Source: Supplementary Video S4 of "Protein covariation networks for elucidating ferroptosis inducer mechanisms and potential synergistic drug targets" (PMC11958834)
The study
The authors found a compound, AX-53802, in a screen for drugs that trigger ferroptosis, a cell death that depends on iron and lipid peroxidation. They use immunostaining, image-based protein networks and live imaging of cultured human cells to work out how it acts. GPX4 is an enzyme that neutralises lipid peroxides.

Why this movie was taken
It is the untreated negative control (no AX-53802) for a matching movie of drug-treated cells. The cells are living HEK293 cells stably expressing GPX4 (cytoplasmic isoform) tagged with GFP. Green is GFP-GPX4, so it shows where the tagged enzyme is and how much there is. The blue channel is not explained for this movie; it is probably a Hoechst-type nuclear stain, as used elsewhere in the paper. Single panel, 10 frames, no printed clock; the frame interval and total duration are not stated. Scale bar 10 µm.

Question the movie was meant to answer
Where is GFP-GPX4 in cells without the drug, and does its distribution change over the imaging period?

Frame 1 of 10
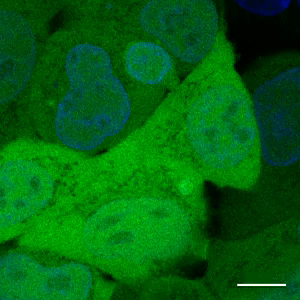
GPX4 protects membranes by using glutathione to reduce phospholipid hydroperoxides to harmless alcohols, which stops the iron-driven chain of lipid peroxidation that kills cells in ferroptosis. The enzyme is small and soluble (a 20 kDa monomer in solution, PMC5053159) and works on lipids at membrane surfaces, so where it sits could matter. These HEK293 cells carry the tagged cytoplasmic isoform and receive no drug; they set the baseline against which any drug-induced relocation or loss must be judged.

At the start, GFP-GPX4 behaves as a mostly soluble protein, filling the cytoplasm smoothly right up to the cell edges without a distinct membrane rim. It also occupies the nucleoplasm, at a slightly lower level in the brightest cells; the fusion is probably small enough to pass nuclear pores. Dense nucleoli largely exclude it, as do many small cytoplasmic bodies near the nuclei, probably vesicles or mitochondria. One strongly expressing cell holds a round body about 3 µm across beside its nucleus, where GFP-GPX4 is about 30% above the surrounding cytoplasm. The same body takes up the nuclear stain, so it is most likely a micronucleus rather than an aggregate, and a single GFP-rich spot can exist without drug.

Neighbours differ widely in GFP-GPX4, presumably through uneven transgene expression. The small round nucleus sits in its own compact, brighter cell, pressed against or overlying the dimmer cell with the two-lobed nucleus. The cells remain in contact with no blebbing or ballooning, so they look viable, though one frame cannot show lipid peroxidation status.

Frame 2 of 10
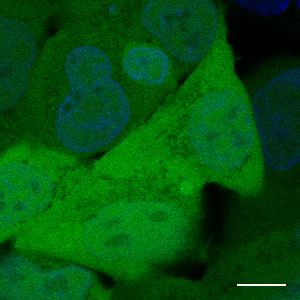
GFP-GPX4 stays diffuse: the enzyme still fills cytoplasm and nucleoplasm, avoids the nucleoli and small perinuclear bodies, and shows no new puncta or shift to the cell edge. The micronucleus persists beside the same nucleus and stays about as enriched in GFP-GPX4 relative to the cytoplasm around it. Its DNA signal is fainter, probably because the optical section cuts it differently. All cells dim by about 15%, bright and dim alike, and most nuclear staining falls too, so a focus change, perhaps with some bleaching, is more likely than loss of enzyme.

The cells themselves are moving. The gap between the two brightest cells and their dim neighbour has widened as the margins bordering it shift, and a notch now marks where bright cells meet near the two-lobed nucleus. Actin-driven edge remodelling and changing adhesion probably account for this. The small round nucleus has become flattened and indented, while nucleoli in several nuclei look different, probably from nuclear movement or a changed optical section. No cell swells or blebs, so nothing here suggests ferroptotic death.

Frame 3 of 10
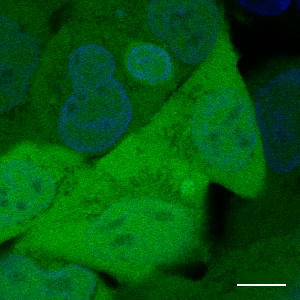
GFP-GPX4 keeps its soluble distribution while the cells around it go on remodelling. The enzyme still fills cytoplasm and nucleoplasm without gathering at membranes or forming new puncta. The micronucleus stays beside the same nucleus, its DNA signal is strong again as a patchy, C-shaped rim, and GFP-GPX4 remains about 25–30% above the surrounding cytoplasm there. A stable body passing in and out of the optical section fits this. The cells have not dimmed further and are if anything slightly brighter, so steady loss of enzyme is unlikely.

The cell margins move in both directions: the gap beside the micronucleus, between the bright cells and their dim neighbour, has narrowed a little, and the notch below the two-lobed nucleus is less distinct. This probably reflects actin-driven edge movement rather than progressive detachment. The small nucleus has rounded up after its indentation, so that deformation was reversible, or partly a change of optical section. GFP-poor bodies near the bright nuclei have rearranged, probably through organelle movement, again without swelling or blebbing.

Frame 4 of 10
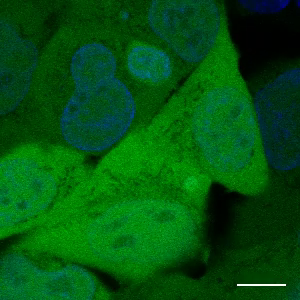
GFP-GPX4 remains a soluble cytoplasmic and nuclear protein, with no membrane enrichment, new puncta or clear loss. The micronucleus moves almost 1 µm towards the upper bright cell, while the main nucleus of its own cell shifts only about 0.2 µm. The micronucleus is therefore displaced within the cytoplasm, or in the optical section, rather than simply being carried by the cell body. Cytoskeletal forces or cytoplasmic flow could push it, but neither is reported here. Its DNA patch is filled rather than C-shaped in this section, and GFP-GPX4 stays enriched in it.

The cell's tapered end, which reaches towards the lobed nucleus below, draws back slightly. Neighbouring nuclei move by different amounts, from almost nothing to about half a micrometre, so stage drift alone does not explain these shifts.

The notch below the two-lobed nucleus is more distinct again, as expected if neighbouring margins fluctuate rather than detach. Nucleoli in the bright nucleus on the upper side are fainter, most likely because the optical section changed. The cells show no swelling or blebbing.

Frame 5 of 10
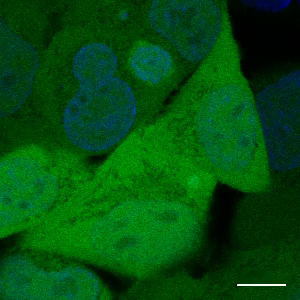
GFP-GPX4 again stays soluble in cytoplasm and nucleus, with no membrane rim, new puncta or obvious loss, so the untreated baseline holds at mid-movie. The micronucleus persists in the same cell, still richer in the enzyme than the cytoplasm around it, but its DNA patch is smaller and rounder, about 2.9 µm across instead of 3.4 µm. Compaction of its chromatin or a different optical section could explain this.

The clearest change is at the lower free margin of the micronucleus-bearing cell. The rounded pocket between it and its dim neighbour has largely closed, and the thin strand bordering the pocket is no longer visible. The neighbour has probably spread into the space by actin-driven protrusion, although a slight focus change could blur this edge too. The wider gap beside the micronucleus stays open, and the slit between the upper bright cell and the cell with the two-lobed nucleus opens further, so contact is remade only locally.

Most nuclei shift the same way by up to about 0.7 µm, so I read this as mainly stage drift rather than migration. The neck of the two-lobed nucleus narrows from about 9 to 8 µm. GFP-poor bodies around the bright nuclei have rearranged again, consistent with continuing organelle movement, and no cell swells or blebs.

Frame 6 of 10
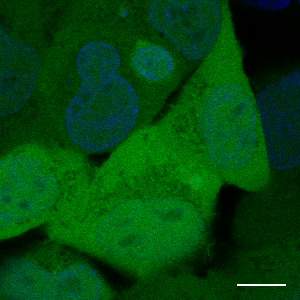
The strongly expressing cell that carries the micronucleus is pulling in its tapered end. That tip, which stretched under the bright cell on its left toward the lobed nucleus, withdraws by roughly 5 µm and becomes blunt, leaving an open gap. This is a much larger step than the slight retraction in frame 4, and probably reflects adhesion release followed by actomyosin contraction. The same cell's nucleus shifts about 1 µm away from the withdrawing end, while the opposite margin advances by about 0.7 µm into the gap and bears a few fine strands, perhaps filopodia or retraction fibres. The nucleus of the left bright cell barely moves, so this is not drift; the cell appears to be shifting its body. The micronucleus follows by only about half a micrometre.

The notch below the two-lobed nucleus also widens as bordering margins separate.

GFP-GPX4 moves with the cytoplasm and stays diffuse, without membrane enrichment or new puncta, and the micronucleus remains slightly richer in it. All cells dim by about 7–12%, and their nuclear staining dims in the same step, so focus or illumination is a likelier cause than enzyme loss. Ordinary motility therefore reshapes an untreated cell without relocating the enzyme, and no swelling or blebbing accompanies it.

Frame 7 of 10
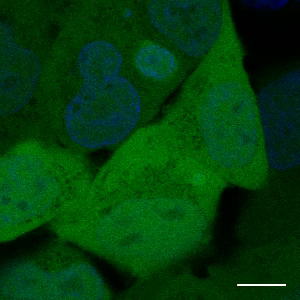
The micronucleus-bearing cell keeps withdrawing its tapered end, but far more slowly than in the last interval. The tip recedes by about another 0.5–1 µm, while the opposite margin moves into the gap by a similar amount. Its nucleus shifts only about 0.4 µm, nearly matched by the two-lobed nucleus, although the left bright cell's nucleus hardly moves. The edges are thus still adjusting, probably by actomyosin pulling at the rear with protrusion ahead, but evidence for further translocation of the whole cell body is weak. The fine strands at the advancing side are no longer clear, so they may have been retracted or left the optical section.

The notch below the two-lobed nucleus deepens into a narrow cleft between the bright cells, so their contact is probably loosening locally. Faint GFP-poor streaks beside this margin could be folds or cytoskeletal bundles.

GFP-GPX4 remains diffuse in cytoplasm and nucleus, without a membrane rim or new bright puncta. The micronucleus persists and stays enriched in it. All cells dim by a further 11–15% and nuclear staining falls by a similar fraction, so this again points to focus or illumination rather than enzyme loss. No swelling or blebbing accompanies the movement.

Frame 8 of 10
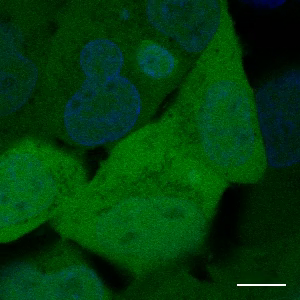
The withdrawal of the micronucleus-bearing cell has largely stalled. Once a shared shift of most nuclei by about 0.3 µm (mainly stage drift) is discounted, its nucleus and blunted end hardly move. The two bright cells instead sharpen their separation below the lobed nucleus. The faint cytoplasm that filled the base of the cleft clears, so the opening reaches deeper and roughly doubles in area, and the margin facing it becomes slightly scalloped. Thin lamellae there have probably retracted after adhesions gave way, though a changed optical section could contribute. Lower down the two cells still touch. The pocket at the lower free margin, which closed around frame 5, is a little larger again, so contact with the dim neighbour remains labile.

The micronucleus moves by about 1 µm, more than the main nucleus, and its GFP-GPX4 is blurrier but still about as enriched over the cytoplasm. GFP-poor bodies and some nucleoli also blur, so a focal shift may explain the softening. The general dimming of the last two intervals has stopped. Elsewhere the enzyme stays diffuse in cytoplasm and nucleus, without membrane enrichment, and no cell swells or blebs.

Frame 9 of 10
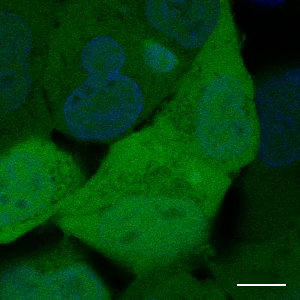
The upper bright cell now does the moving. Its lower free corner withdraws by roughly 3 µm, while its nucleus shifts about 1 µm the same way and gains a shallow indentation on its outer side. The main nucleus of the micronucleus-bearing cell hardly moves, so this is not drift. Release of adhesions at that corner, followed by actomyosin contraction, would explain it. A small notch appears where the two cells meet, so their contact probably loosens at the edge.

The cell with the two-lobed nucleus also pulls back its lower margin by up to about 1 µm and widens the cleft beneath. A thin slit opens along its left side, while its slit against the upper bright cell narrows. Its lower nuclear lobe flattens.

The small nucleus tapers and its cross-section falls by about a third, together with the compact bright cell around it. Its stain is no denser relative to the two-lobed nucleus, so the cell leaving the optical section fits better than condensation of its chromatin.

The micronucleus is sharper again. GFP-GPX4 signal recovers slightly in all cells, as a focal or illumination change predicts and simple bleaching does not. The enzyme stays diffuse through this retraction, without membrane enrichment, and no cell swells or blebs.

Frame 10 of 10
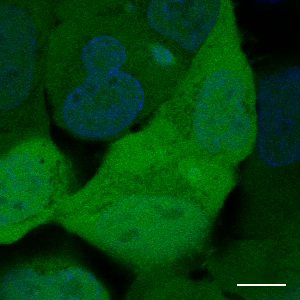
The left bright cell now retracts. Its margin facing the cleft withdraws by roughly 2–3 µm while its nucleus stays almost in place, so this is local edge movement rather than drift. The cleft deepens, leaving a narrower bridge to the micronucleus-bearing cell. The thin strand that tied this junction to the cell below is also gone, probably because an adhesion released. The slit beside the two-lobed nucleus lengthens as that cell separates from its left neighbour. The upper cell's nucleus moves about another 1 µm, and the micronucleus moves a similar distance the same way while its own main nucleus stays put. Fine processes, perhaps retraction fibres, extend from the upper cell's outer edge.

Small, round GFP-poor bodies become distinct near the left bright nucleus, probably vesicles or lipid droplets that moved or entered the optical section. The small nucleus and the compact cell around it shrink sharply again in cross-section, most simply because that cell is leaving the optical section, though nuclear condensation is not excluded.

Across the movie, GFP-GPX4 stays diffuse in cytoplasm and nucleus, without membrane enrichment. Its signal recovers further but remains about a quarter to a third below the start. The one bright spot, the micronucleus, was present from the start, so ordinary remodelling alone does not visibly relocate the enzyme, and no cell swells or blebs.

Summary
GPX4 uses glutathione to reduce lipid hydroperoxides in membranes, halting the chain reaction behind ferroptosis. In these untreated cells, GFP-GPX4 behaves as a mostly soluble protein throughout frames 1–10: it fills cytoplasm and nucleoplasm, is reduced in nucleoli and small perinuclear bodies, and forms no membrane rim. One bright juxtanuclear spot is present from the start; it takes up the nuclear stain, so it is most likely a micronucleus. Cells dim by 33–40% to frames 7–8 and then partly recover. Nuclear staining dims over the same frames and recovers in most nuclei, so focus or illumination probably contributes along with bleaching.

The cells keep moving. Margins fluctuate in frames 1–5; the micronucleus-bearing cell withdraws its tapered end in frames 6–7 and stalls in frame 8. The upper bright cell's lower corner retracts in frame 9, and the left bright cell's margin in frame 10. The small notch near the two-lobed nucleus thus becomes a deep cleft, with a narrow bridge joining two bright cells. Actomyosin contraction and adhesion release probably drive this. No cell visibly swells or blebs, but lipid peroxidation was not measured.

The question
Without drug, GFP-GPX4 is diffuse in cytoplasm and nucleoplasm, and its distribution does not change appreciably. Frames 1, 3, 6, 8 and 10 all show this, even as cell shape changes. The matching drug movie shows what a change looks like: bright lines of GFP-GPX4 sharpen along cell–cell contacts, and the strength of line-like signal inside the cell sheet roughly doubles, whereas the same measure stays flat here. The movie answers clearly for large-scale relocation: no membrane recruitment or sustained new puncta appear. It answers only partly for amount, because the signal ends a quarter to a third below its start and bleaching, focus and true loss of enzyme cannot be separated; GFP also dims in the drug movie, so dimming alone is not a drug effect. It also covers few cells, in one optical plane, over an unstated time, and the overexpressed tag may not match endogenous GPX4. A single juxtanuclear spot in a drug-treated cell would not by itself indicate a drug effect.

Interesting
First, the micronucleus, about 3 µm wide, holds GFP-GPX4 up to 30% above the surrounding cytoplasm. Its DNA patch becomes smaller and rounder after frame 4 (about 3.3 to 2.7 µm), its GFP excess falls to about 15%, and it drifts from its main nucleus, centre to nuclear edge, from about 4 to 6 µm. I am confident that it contains DNA; a nuclear bleb joined out of plane is not excluded. Micronuclei compact after their envelope ruptures (PMC12129451), which could fit, but a changing optical section could mimic it, and a tag present on both sides of the envelope cannot report rupture. A nuclear-localised reporter with labelled lamin in Z-stacks would decide.

Second, the two-lobed nucleus narrows at its neck from about 9.5 to 7.3 µm while its area barely changes. This could reflect cytoskeletal constriction or a weak lamina; tilt or two overlapping nuclei could mimic it. Confidence is moderate. Z-stacks with labelled lamin, with and without myosin inhibition, would test it.

Third, the small nucleus falls from about 10 to 5 µm in length, gradually to frame 8 and steeply after. It lies in its own compact cell, richer in GFP-GPX4 than its surroundings, and that cell's outline shrinks with it while the stain hardly becomes denser. I therefore favour a small cell moving out of the focal plane, perhaps one lying on or inside its neighbour, over a dying cell, with moderate confidence. Z-stacks with a membrane label and a caspase or membrane-permeability reporter would decide, and unilluminated controls would test for phototoxicity.

